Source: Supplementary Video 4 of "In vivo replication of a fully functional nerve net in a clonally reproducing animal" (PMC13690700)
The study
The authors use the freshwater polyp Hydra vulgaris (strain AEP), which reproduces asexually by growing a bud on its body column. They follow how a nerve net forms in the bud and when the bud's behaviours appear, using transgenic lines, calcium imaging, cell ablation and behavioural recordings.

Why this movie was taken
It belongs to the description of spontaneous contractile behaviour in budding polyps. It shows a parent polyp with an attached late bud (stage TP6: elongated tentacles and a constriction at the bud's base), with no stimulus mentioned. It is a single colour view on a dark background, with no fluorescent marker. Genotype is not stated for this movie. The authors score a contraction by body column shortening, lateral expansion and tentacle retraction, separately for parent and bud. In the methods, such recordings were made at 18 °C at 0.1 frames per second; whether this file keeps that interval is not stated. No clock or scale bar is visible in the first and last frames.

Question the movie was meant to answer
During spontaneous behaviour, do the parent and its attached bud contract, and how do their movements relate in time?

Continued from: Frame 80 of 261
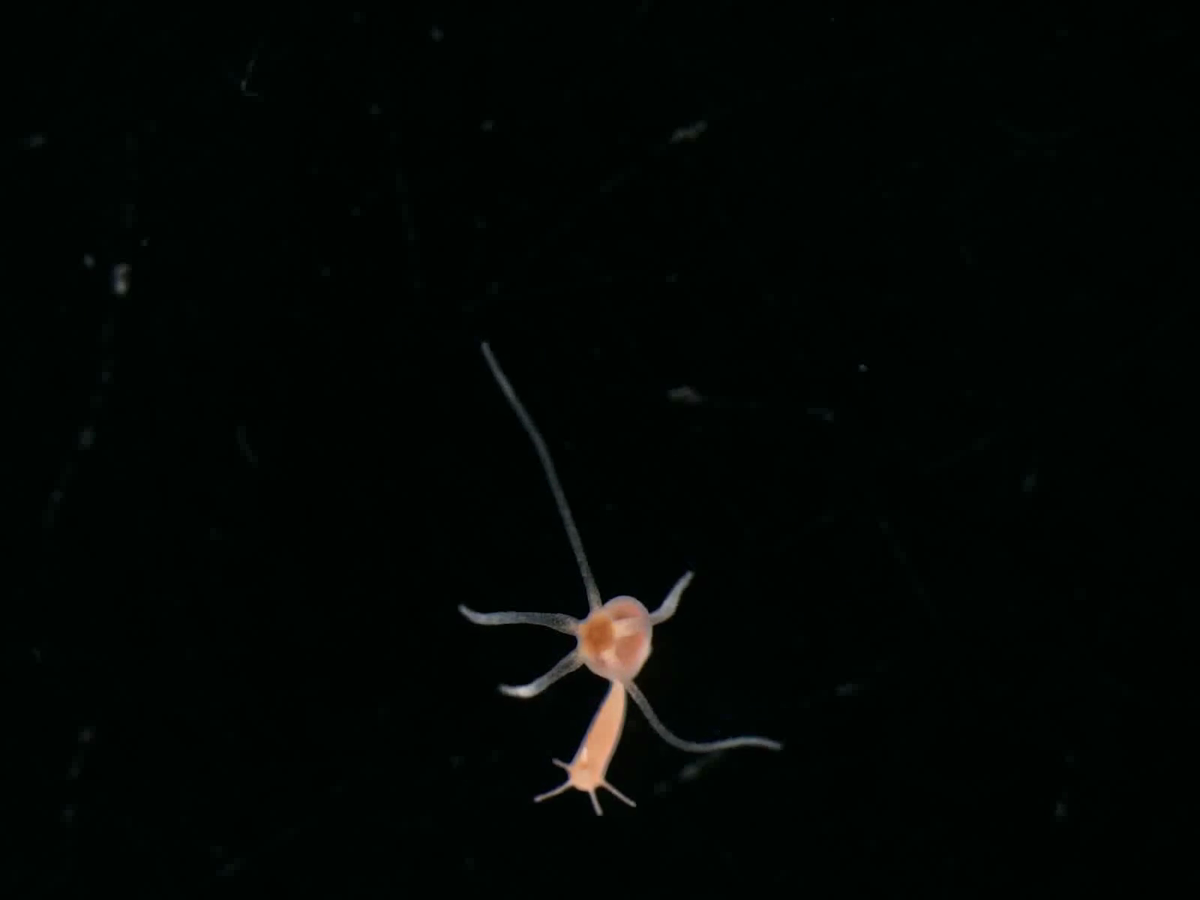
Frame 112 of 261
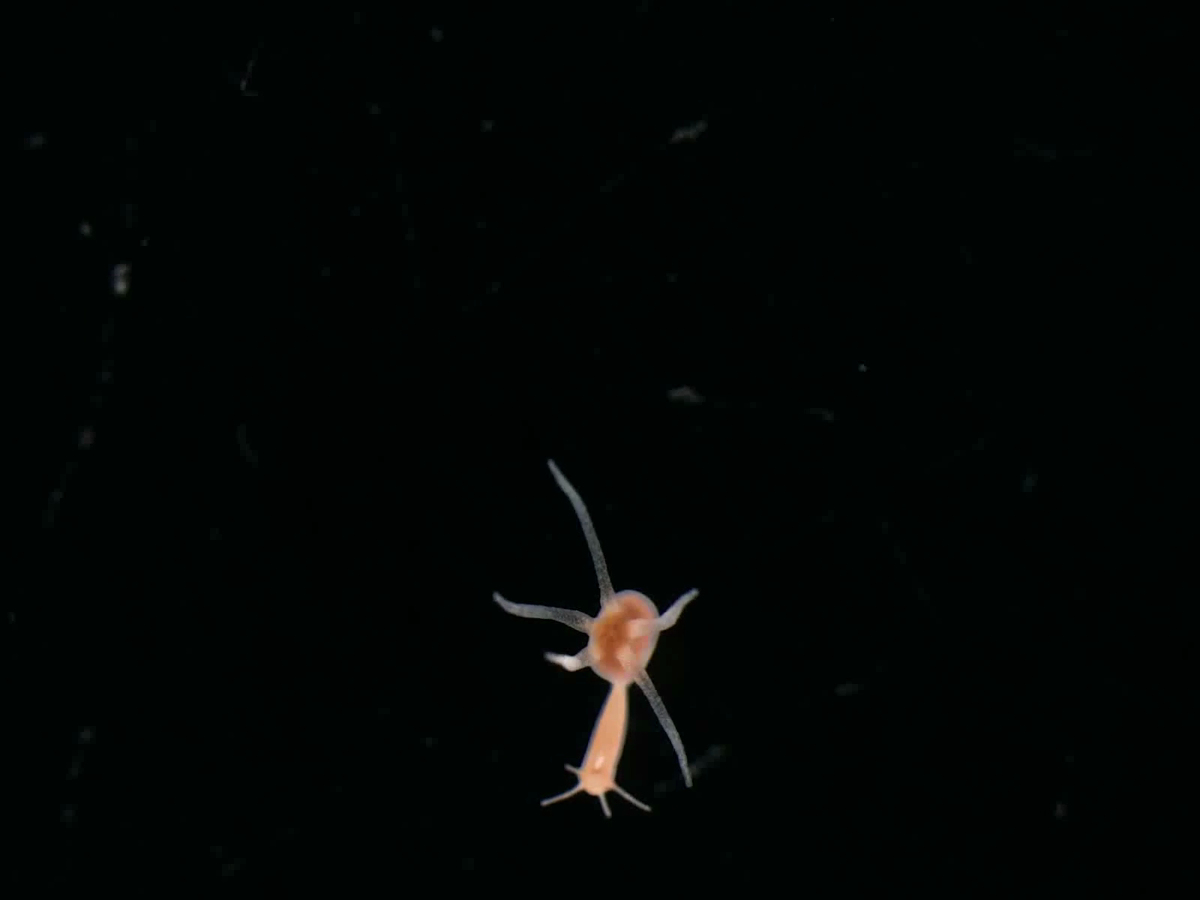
The parent's tentacles now retract strongly while its column stays contracted. The long tentacle opposite the bud loses nearly half its length, the one beside the bud about a third, and one short tentacle about half. Both long ones thicken, so longitudinal muscle shortening is more likely than a change of tilt alone. Retraction is stepwise: several tentacles shorten around frames 85–91 and again, more strongly, around frames 101–107, with little change between. Shared steps suggest a common drive, probably contraction pulses through the oral nerve net and coupled epithelium, so the tentacles act less independently than before. One short tentacle hardly changes, so recruitment remains uneven.

The column stays a compact sac, only slightly more oval, which could reflect rolling or minor relaxation.

The bud swings slightly but keeps its length and extended tentacles through both steps, its head staying within a few percent of a body length of its place throughout. Its muscle therefore shows no visible response even to the parent's coordinated retraction, not even a brief one.

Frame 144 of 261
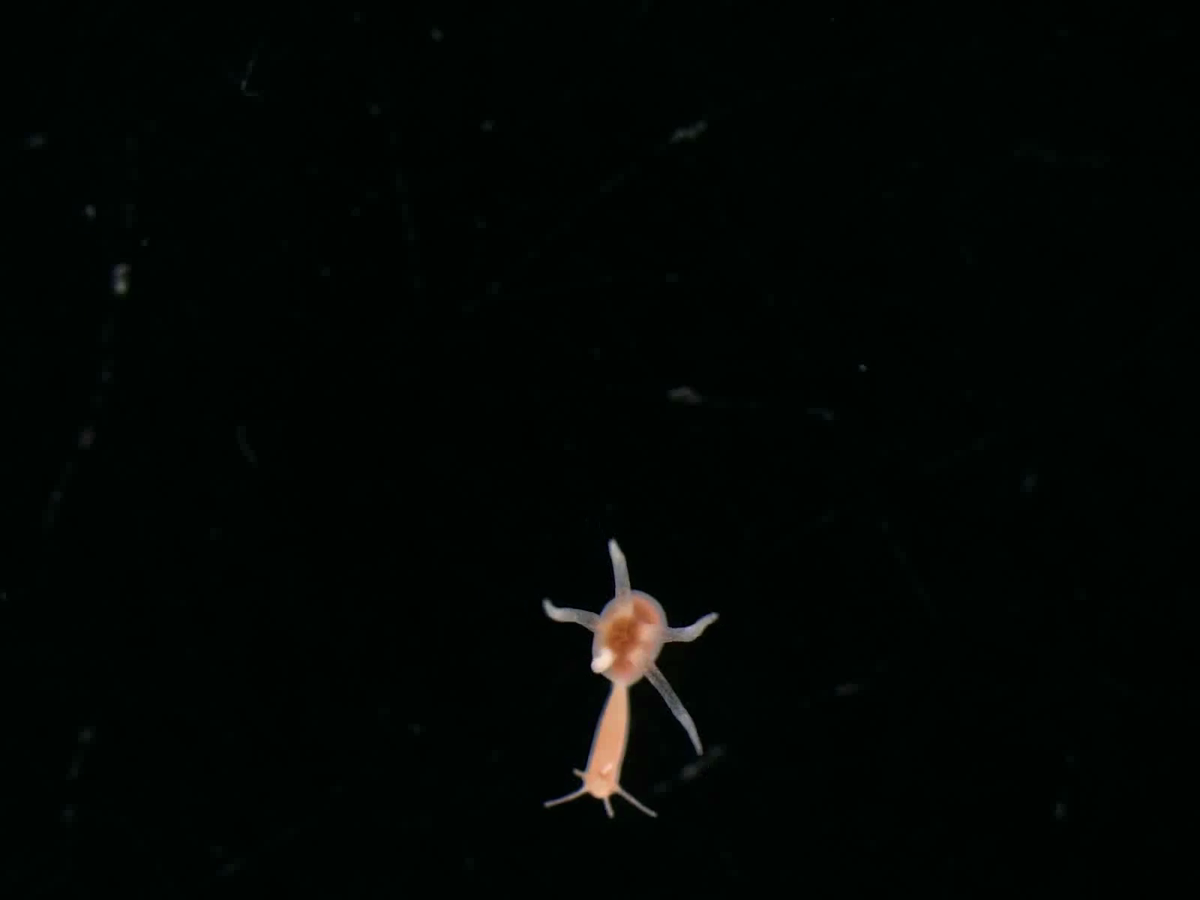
The parent's tentacles retract further in another pair of steps while its column holds its contraction. The long tentacle opposite the bud loses about 60% of its length, first between frames 112 and 117, then again after frame 133, with almost no change between. Its neighbour loses about 40%, mostly late. The one beside the bud shortens by a fifth in the early step, partly re-extends by frame 133, then shortens again. This stepwise timing fits renewed activation of the tentacles' lengthwise muscle, perhaps by intermittent contraction pulses, with relaxation between them differing among tentacles.

Recruitment is still uneven: one short tentacle swings but keeps its length. Another becomes a stub in front of the body, probably by pointing toward the viewer as well as retracting. The column remains a plump sac, so its muscle is probably still holding tension, though the end-on view hides small changes.

The bud keeps its column length and extended tentacles through both steps, turning only slightly. It again shows no visible contraction matching the parent's.

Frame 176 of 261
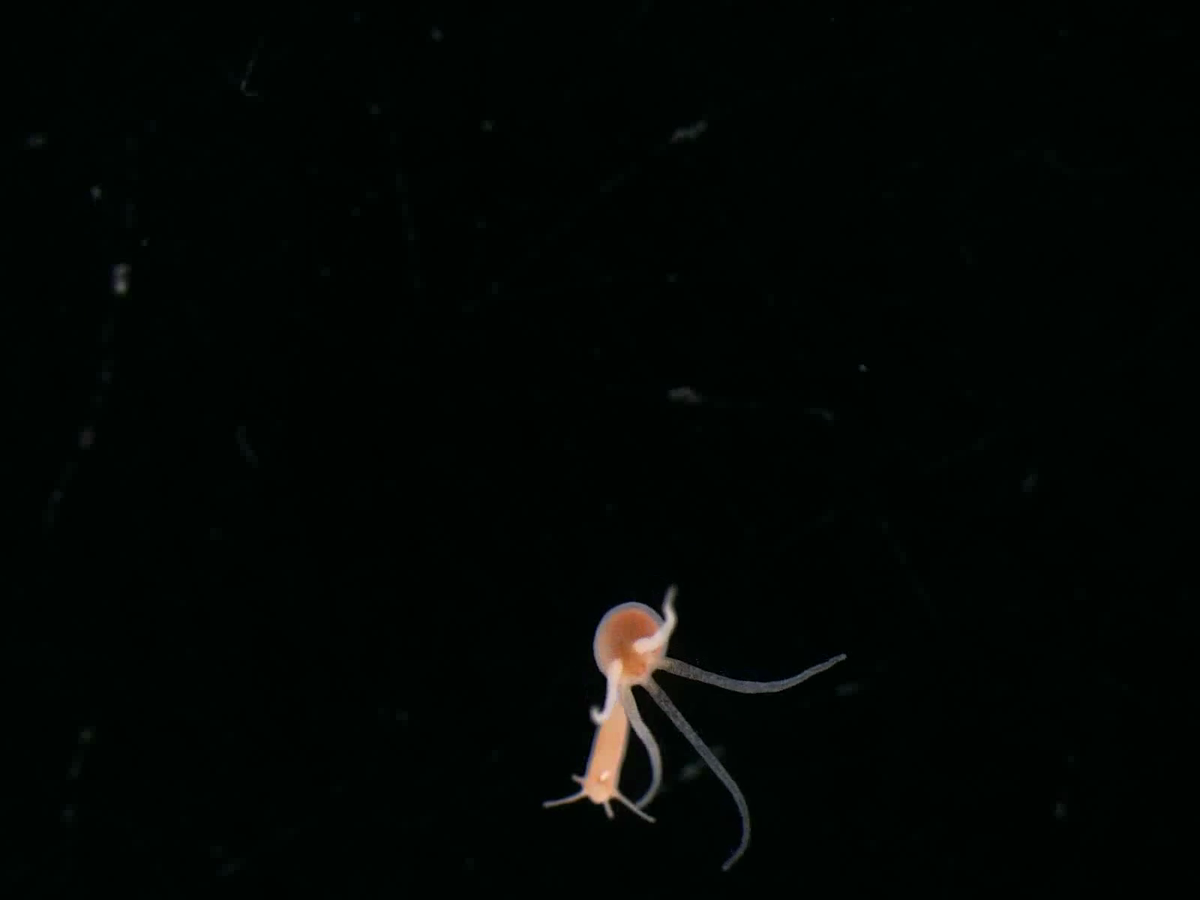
The parent's tentacles are now relaxing and re-extending, while its column stays contracted. The neighbour of the long tentacle beside the bud roughly triples in length, and the one beside the bud about doubles. Both thin as they lengthen, which favours true extension over tilt. They lengthen fairly smoothly, unlike the stepwise retractions, as expected if contraction pulses pause and the lengthwise muscle slackens. The frames show no electrical activity.

Recovery is uneven: two tentacles stay short and opaque. The stub that faced the viewer uncurls and swings down beside the bud, so foreshortening explained part of its apparent retraction, though it may also be extending.

From about frame 160 the tentacle bases shift across the sac toward the bud, so the parent's head is probably bending or rolling that way. The sac stays compact, and this posture would hide slight column elongation.

The bud keeps its shape and extended tentacles, following neither the parent's retraction nor its recovery.

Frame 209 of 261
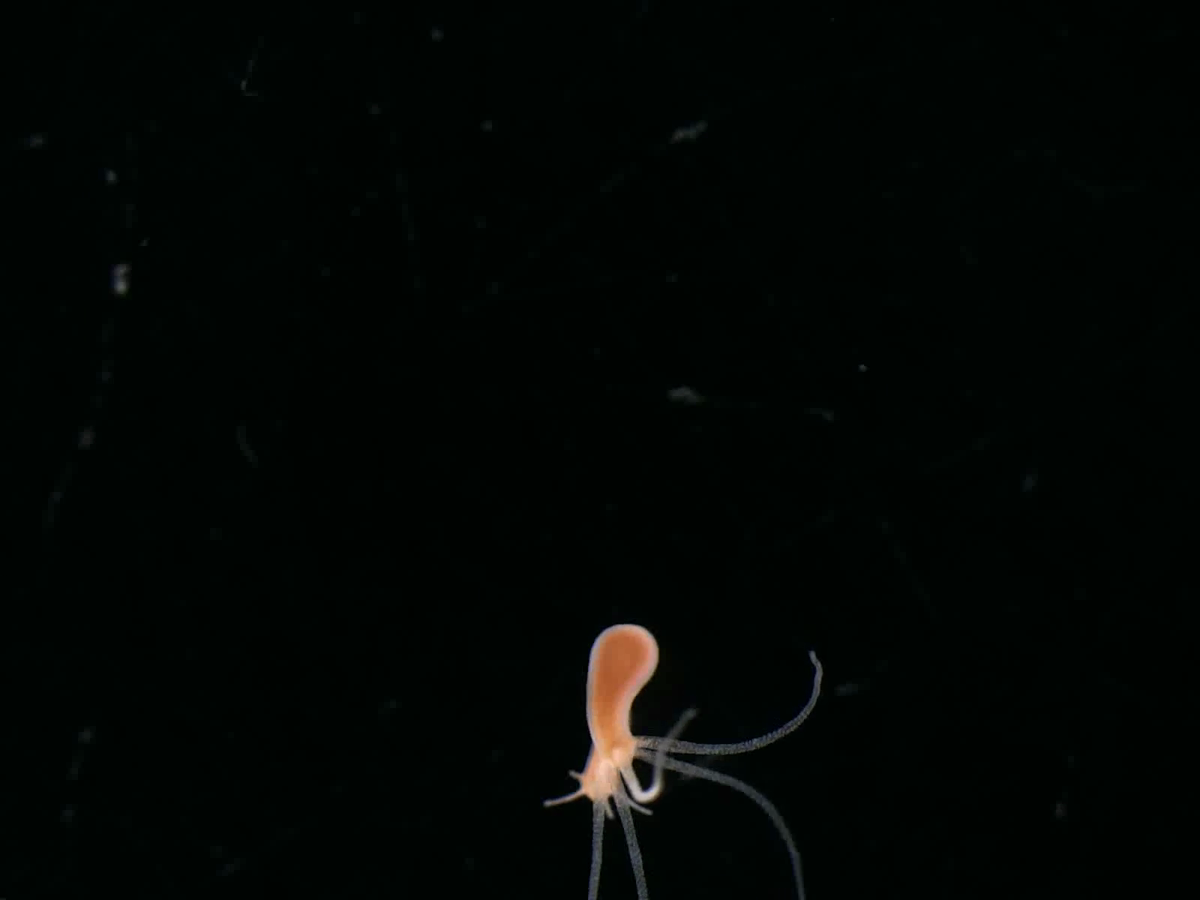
The parent's column is now re-extending. Its rounded sac becomes a curved, elongated body, and the distance from its far end to the tentacle crown grows by more than half. The head advances in smooth, fairly even steps toward the bud, and the oral half narrows, which favours true lengthening over tilt alone. The lengthwise ectodermal muscle is probably slackening while circular endodermal fibres squeeze gut fluid headward, though the column also swings out of its end-on posture, which exaggerates the gain.

Column recovery becomes visible only after the tentacles began theirs. Their re-extension continues: one of the two that had stayed short unhooks, thins and lengthens beyond the view, with two others also leaving it. The last remains thick at its base and bent, so release is uneven.

The parent's head slides in front of the bud and hides its body, so the bud's apparent shortening is overlap. The bud's head stays in place with tentacles extended, showing no contraction, but its column can no longer be measured.

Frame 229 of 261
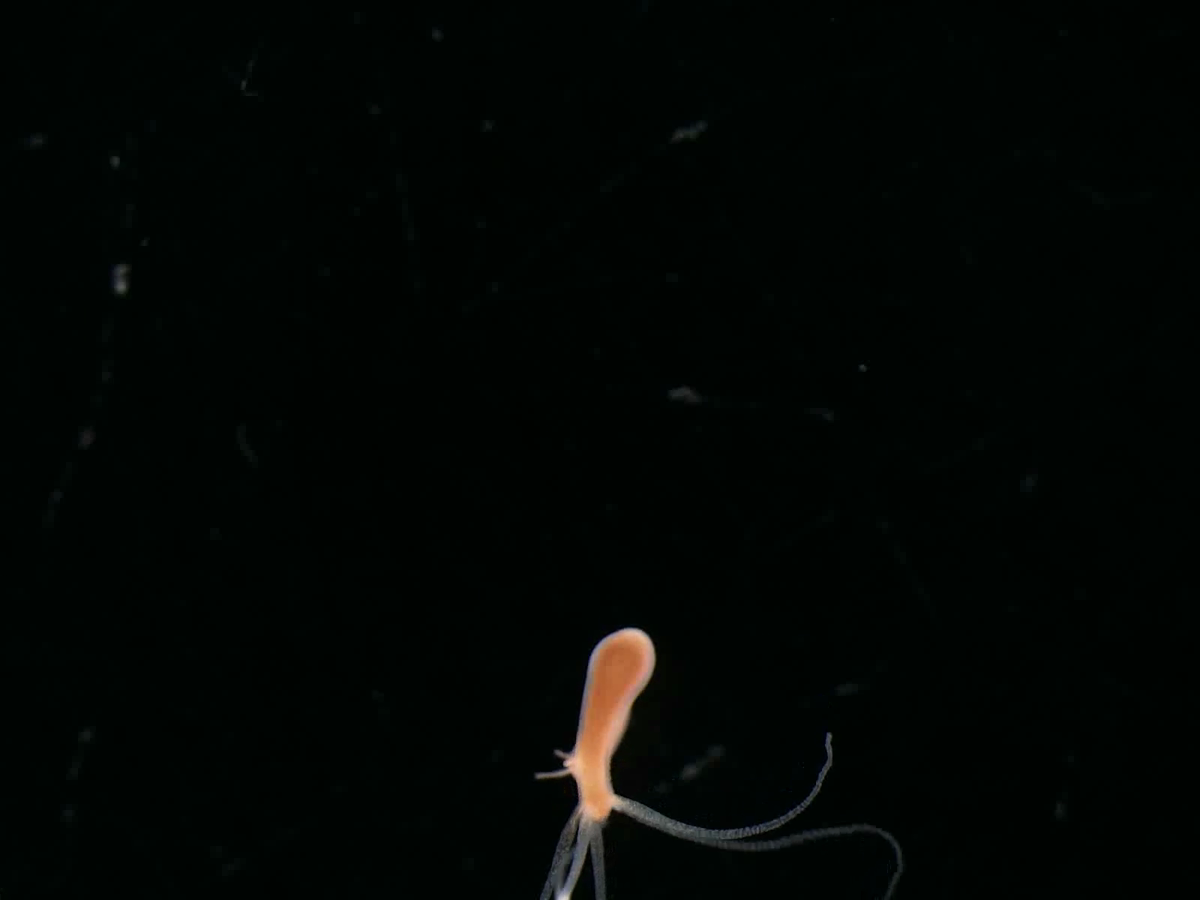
The parent's column is still re-extending, and its head now slides past the bud's head instead of stopping over it. The distance from its rounded end to the tentacle crown grows by roughly a third, fairly evenly. The column straightens and its oral half narrows, so real lengthening accounts for much of the gain. Slackening of the lengthwise ectodermal muscle, with circular endodermal fibres moving gut fluid headward, probably continues uninterrupted by any visible contraction pulse.

The two long tentacles on the side away from the bud stay extended, their bases carried along by the head. The thick hooked tentacle now points ahead of the mouth and reaches about twice as far, through unfolding, extension or both.

The bud's head holds still at first, then moves footward rather abruptly after about frame 222, by about a fifth of its earlier body length. Its clearest tentacle looks marginally shorter. Because the move starts just as the parent's head slips past, displacement by the parent and a bud shortening could both explain it, and the hidden column cannot decide between them.

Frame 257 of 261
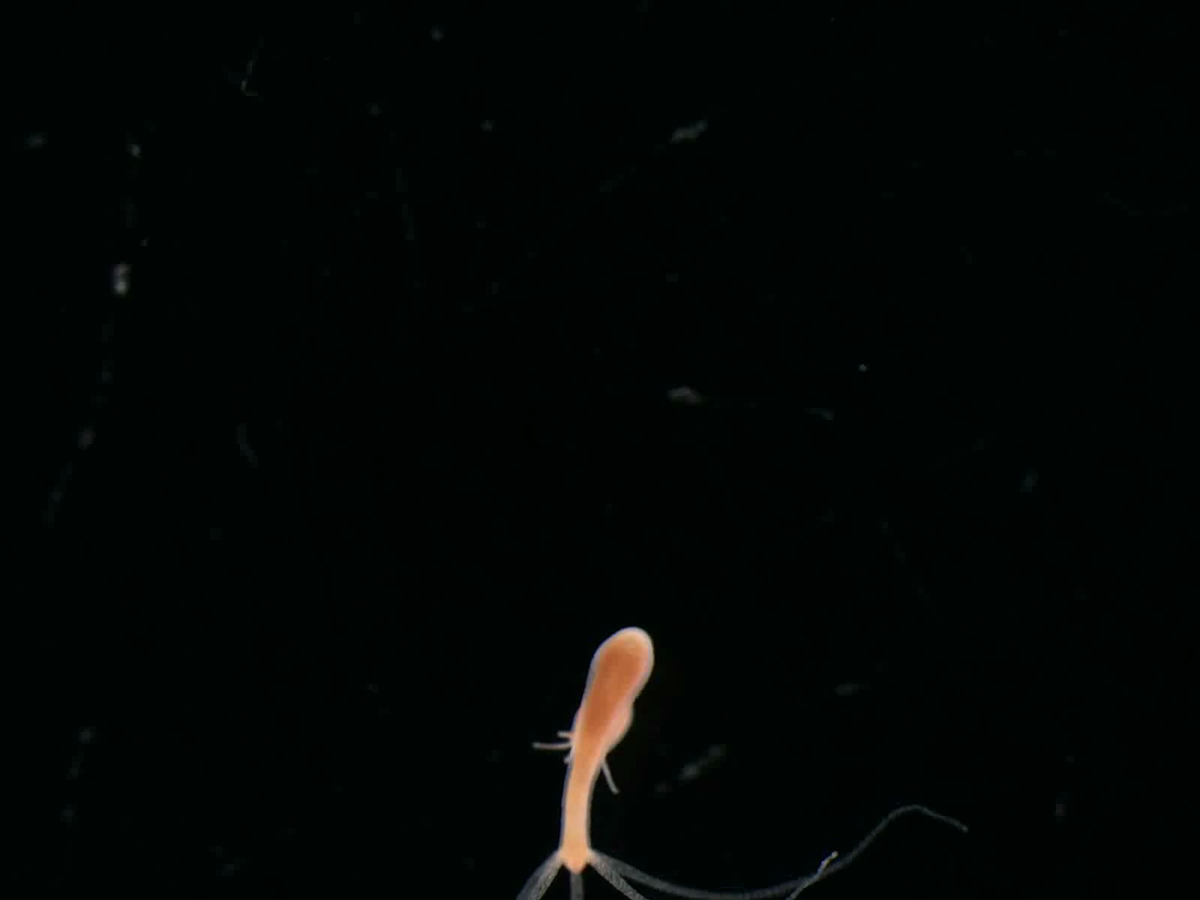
The parent is still recovering from its contraction, and its column now regains a slender oral half. The distance from the rounded end to the tentacle crown grows by about 30%, fairly evenly, with no visible contraction pulse. The narrowing of the oral column supports true lengthening, probably as lengthwise ectodermal muscle relaxes and circular endodermal fibres squeeze gut fluid headward. The aboral half stays broad, so recovery is uneven along the body. The long tentacles remain extended; one uncurls and thins.

The bud's head keeps moving footward, by about another 30% of its earlier body length, quickly at first and then ever more slowly, and its body bulges from behind both sides of the parent. Retreat of the head together with widening is what a bud contraction would look like, and it happens while the parent elongates. Its extended tentacles do not exclude this: in a companion recording, a bud of the same stage contracts to about two-thirds of its length and widens while keeping its tentacles out. However, one tentacle emerges on the opposite side as the parent narrows and its head passes, so uncovering, rolling or tilting could explain part of it. With the bud's base hidden, an independent contraction is plausible but not established.

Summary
Parent and bud share continuous epithelial layers whose cells are also muscle. Times are frame numbers; at 0.1 frames per second the file would last about 43 minutes, but every fifth frame repeats the one before, so real durations are uncertain.

The parent is already shortening at frame 4, and by about 54 its lengthwise ectodermal muscle has brought the column to roughly a third or less of its starting length, without re-extension, and widened it into a sac. The pace is steady at first, slows around 22–31, surges at 32–37, then continues more slowly until a sudden head movement at 54. This fits stronger bursts on top of sustained drive, but single pulses are not resolved, no electrical activity was recorded, and end-on tilt exaggerates the final loss.

The long tentacles lose only about a tenth to a fifth of their length by frame 45. Retraction becomes clear at 59–80 and proceeds in steps until about 144, while the column stays compact. Tentacles begin re-extending between 144 and 176. The column visibly follows from 176–209, reaching about two-thirds of its starting length by 257, probably through ectodermal relaxation and circular endodermal squeezing.

The bud tilts with the parental wall, then straightens, lengthens and slims (mostly frames 41–80). It holds that shape, tentacles out, until the parent's head covers it by 209.

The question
The movie answers this partly. The parent clearly contracts: column shortening and widening are plain between frames 7, 29 and 45, and tentacle retraction by 112. The bud shows no clear contraction alongside it. It is longer and slimmer at 112 than at 7, so its visible shape change runs opposite to the parent's, and its head holds steady in every frame through the parent's stepwise tentacle retraction. The brief compaction near frame 35 could be bending.

After about 222 the bud's head moves footward by about half its earlier body length, and by 257 its body bulges on both sides of the parent. This may be a separate, later bud contraction during the parent's elongation, but overlap hides its base, and tilting or pushing by the parent is not excluded. Independence is therefore supported for one parental contraction. Independent bud contraction is plausible here but not shown. In a companion recording, a TP6 bud contracts while its parent stays extended.

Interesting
The parent's column and tentacles contract and recover at different times. The column shortens well before the tentacles retract strongly, and the tentacles re-extend first. Separate motor drives could explain this: in other work, distinct neuron subsets drive contraction of the body column and of the peduncle, and a related subset lies in the tentacles, its activity not yet imaged in that study (PMC8144215). I am fairly sure of the order, but not of the cause. Calcium imaging of column and tentacle neurons and muscle in one animal would test it.

The bud lengthens as the parent shortens. Gut fluid forced through a still-open base could inflate it, or its own muscle could elongate it or relax from an initial partial contraction. In the companion recording a resting TP6 bud is slender and a contracted one stubby with its tentacles still out, so the plump bud at the start here may be partly contracted. The lengthening is likely real, though unbending adds to it; the mechanism is a guess. Dye in the parent's gut, together with bud muscle calcium imaging, would separate these.

The parent re-extends about 140° away from its original direction, past its bud. Contraction may reset posture for exploring new space, or the bud's weight and asymmetric attachment may steer it. I am confident of the reorientation, not of its function. Comparing re-extension angles in budding and budless polyps, filmed from two sides, would test this.

